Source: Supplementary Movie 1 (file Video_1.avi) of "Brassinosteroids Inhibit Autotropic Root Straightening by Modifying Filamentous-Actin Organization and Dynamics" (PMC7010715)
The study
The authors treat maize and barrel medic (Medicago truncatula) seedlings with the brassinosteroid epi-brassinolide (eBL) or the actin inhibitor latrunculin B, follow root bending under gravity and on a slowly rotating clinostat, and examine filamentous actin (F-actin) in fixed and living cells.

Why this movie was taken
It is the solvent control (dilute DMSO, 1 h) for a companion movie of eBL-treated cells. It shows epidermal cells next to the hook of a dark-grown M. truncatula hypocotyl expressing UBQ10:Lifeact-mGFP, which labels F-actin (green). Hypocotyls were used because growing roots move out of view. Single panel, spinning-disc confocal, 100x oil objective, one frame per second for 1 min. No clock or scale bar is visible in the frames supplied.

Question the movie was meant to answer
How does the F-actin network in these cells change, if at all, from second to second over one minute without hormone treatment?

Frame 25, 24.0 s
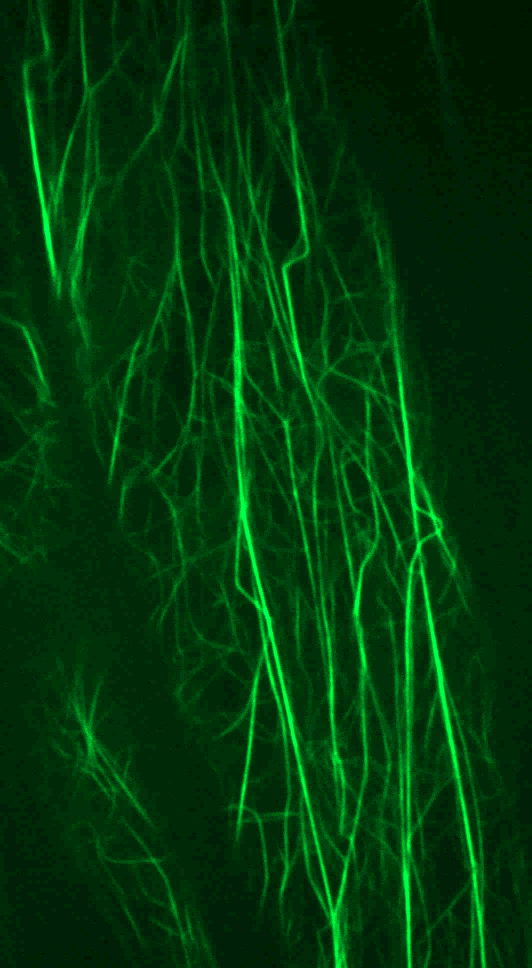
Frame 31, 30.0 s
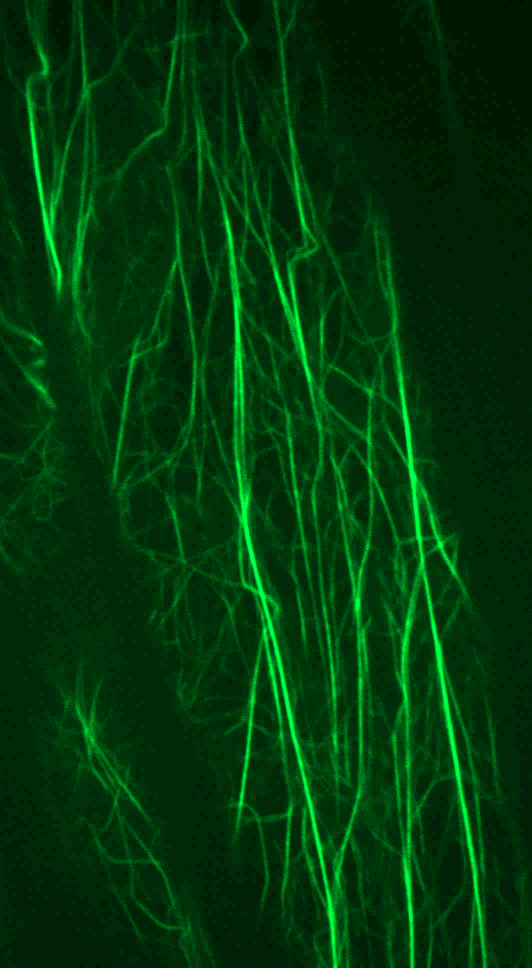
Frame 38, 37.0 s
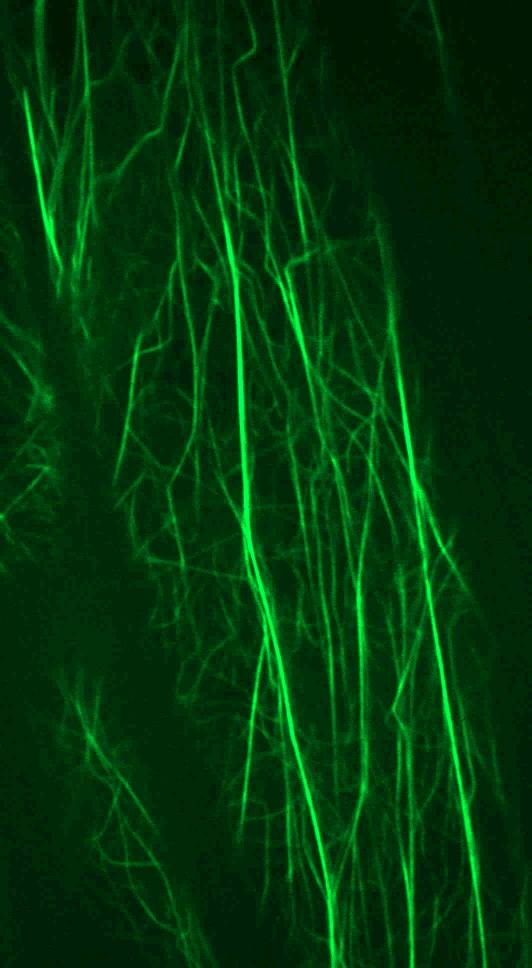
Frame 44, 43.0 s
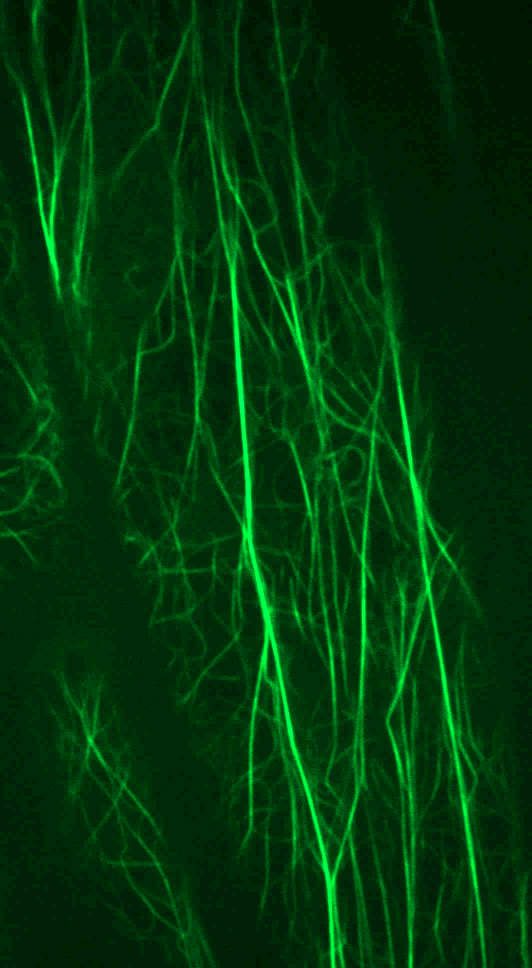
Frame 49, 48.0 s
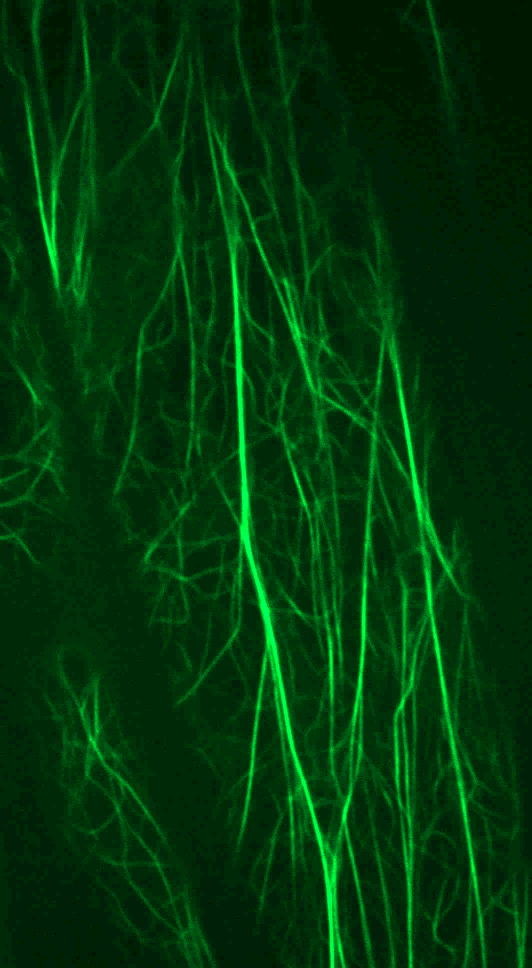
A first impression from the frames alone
A bundle buckles just after it loses its connection to the outer-flank bundle. The notes describe the partner exchange (20-30 s) and the inner-flank kink (from 31 s) as separate events, but the frames suggest a sequence. Until about 27 s this bundle is straight and bright and meets the loop. Its upper part dims at 29 s, it is bowed at 30 s and zigzagged at 32-36 s. Meanwhile the outer-flank bundle that won the connection stays straight. Inference: the junction carried load, and losing it left the bundle unable to resist motor-driven compression. That would make rewiring a way of redistributing force between bundles, and one bundle's switch a cause of its neighbour's buckling. One example, so the order could be coincidence.

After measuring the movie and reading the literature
Actin bundle kinks while thinning, before any detachment
In one living plant cell an actin cable dims and folds into a kink within a few seconds of swapping partners at a junction, but a strand to its neighbour is still visible as the fold forms, and none of the four kinks examined in this cell followed a clear loss of connection.

What cannot be tested comes first: one movie of one optical plane holds no force, motor or depth data, so no cause of buckling can be established. The first reader proposed that an inner-flank actin bundle buckled because it lost a load-bearing junction with the outer-flank bundle.

The kink is real. The bundle is straight until 27 s, bows slightly at 29 s, and at 31-33 s is 11-14 px off its chord at 25-35 degrees. Adjacent levels move in opposite directions while the outer bundle barely shifts, so drift cannot explain it. Dimming begins about 1-2 s before the visible bend and is not confined to the junction; two strands are visible by 31 s.

The detachment is not confirmed. At 30-33 s, as the kink forms, a diagonal arm to the outer bundle stands in the top 2-4% of a strict null that includes real neighbouring strands. It does not pass at 29 s, nor at 34-38 s, when it may be lost; it passes again at 41-43 s with the kink still there. That test also misses the plainly visible arm at 26-27 s, so failing it is not proof of loss.

Four kinks were examined in this cell, chosen by eye; in 0 of 4 did clear detachment come first. The outer bundle, straight during the event, had kinked by up to 20 degrees at 4-7 s and 12-16 s. The central kink grows to about 25 px by 19-21 s with a continuous ridge, and by eye frays later.

Some measurements favour a weaker form of the idea. The central ridge dims as its kink starts, and the outer junction segment drops about 25% before its second kink, though a sliding apex and saturation confound that value. The first outer kink shows almost no dimming, so thinning is not required either. In the eBL movie one branch fades at its junction and later bends mildly, a weak test.

The best account is ordinary remodelling: a thinning bundle, a sliding junction and a fold, with motor compression or sideways pull inferred. Partial weakening at the junction remains possible.

The paper reports global pixel-change measures, and no single-bundle event was found in the passages, figures or supplements examined. Buckling driven by myosin XI in plant cells is already known, as cited by an opened modelling paper. What is left as new is one described event without a tested cause, so the interest is low.

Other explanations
1) Full detachment releases load and the bundle buckles (the first reader's idea). For: the arm is weak at f30 and in f35-39. Against: arm seen at f31-34 as the kink forms, back at f42-44 with the kink still present, 0 of 4 kinks preceded by clear detachment. About 5%.
2) Partial transfer or weakening at the junction lowers load or stiffness and the bundle folds. For: dimming leads or accompanies 2 of 4 kinks (inner, central), and a confounded drop precedes a third (outer, f13-17). Against: the outer kink at f5-8 has no such drop; dimming also occurs away from the junction; no force data. About 15%.
3) Sideways pull by the strand that joins near the kink. For: a strand meets it at y~690 in f29-31 and the apex moves left. Against: the apex travels down to y~716-720 by f40-42 and the Z shape has two corners. About 14%; it may act together with the best explanation.
4) Artefact: drift, focus, or tracer jumps between parallel strands. For: two strands run side by side and traces after f35 jump. Against: the kink is plain by eye and adjacent rows shift oppositely while the neighbour hardly moves. About 3% for the kink; focus could account for some dimming.
5) Crossing in projection, never joined. One plane cannot exclude it, although the strand beyond the crossing changes direction with the arm. About 3%; the load argument would also fail.

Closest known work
Nearest opened: PMC13280191 (passages), a plant actin model that cites Cai et al. 2014 for myosin XI generating forces that buckle filaments and help remodel the array. Same: buckling as part of remodelling in plant epidermal cells. Differs: filaments, no junction event. The Cai paper itself was not read. Left as new: only a single description of a bundle kinking as its junction slides, with no tested cause.
PMC3792037 (passages): Arabidopsis xik root hairs have reduced actin dynamics; proposes that myosins pull or straighten cables or that flow moves them. Differs: root hairs, correlation measure.
PMC5478281 (passages): axon zippering set by tension against adhesion. Same: sliding junctions as a force balance. Differs: axons.
PMC3545444 (abstract only): myosin filaments compress and buckle reconstituted actin. Differs: in vitro.
PMC5256887 (abstract only): simulated networks that buckle and bundle. Differs: not plant.
No paper found in ten searches of open titles and abstracts reports bundle detachment followed by partner buckling in a plant cell.

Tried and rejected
The rotated null proved too easy; the parallel null replaces it for judging the arm. Length budget along the path: the excess over the chord rises from 1.6 to about 10 px, but the top point moves, so no slack transfer is claimed. Automatic traces after f35 jump strands. An apparent inner-bundle kink in f12-17 was rejected because the tracer switches strands. A retracting bright end (y~615-637, f35-40), seen by eye, is not isolated by the kymograph. Central offsets after f28 are unreliable. Earlier wording that other cables fold 'just as sharply' is withdrawn: the outer kinks reach 18-20 deg against 25-35 deg here. Not possible here: laser cutting, z-stacks, motor mutants, or a blind count of junction losses against matched intact bundles.

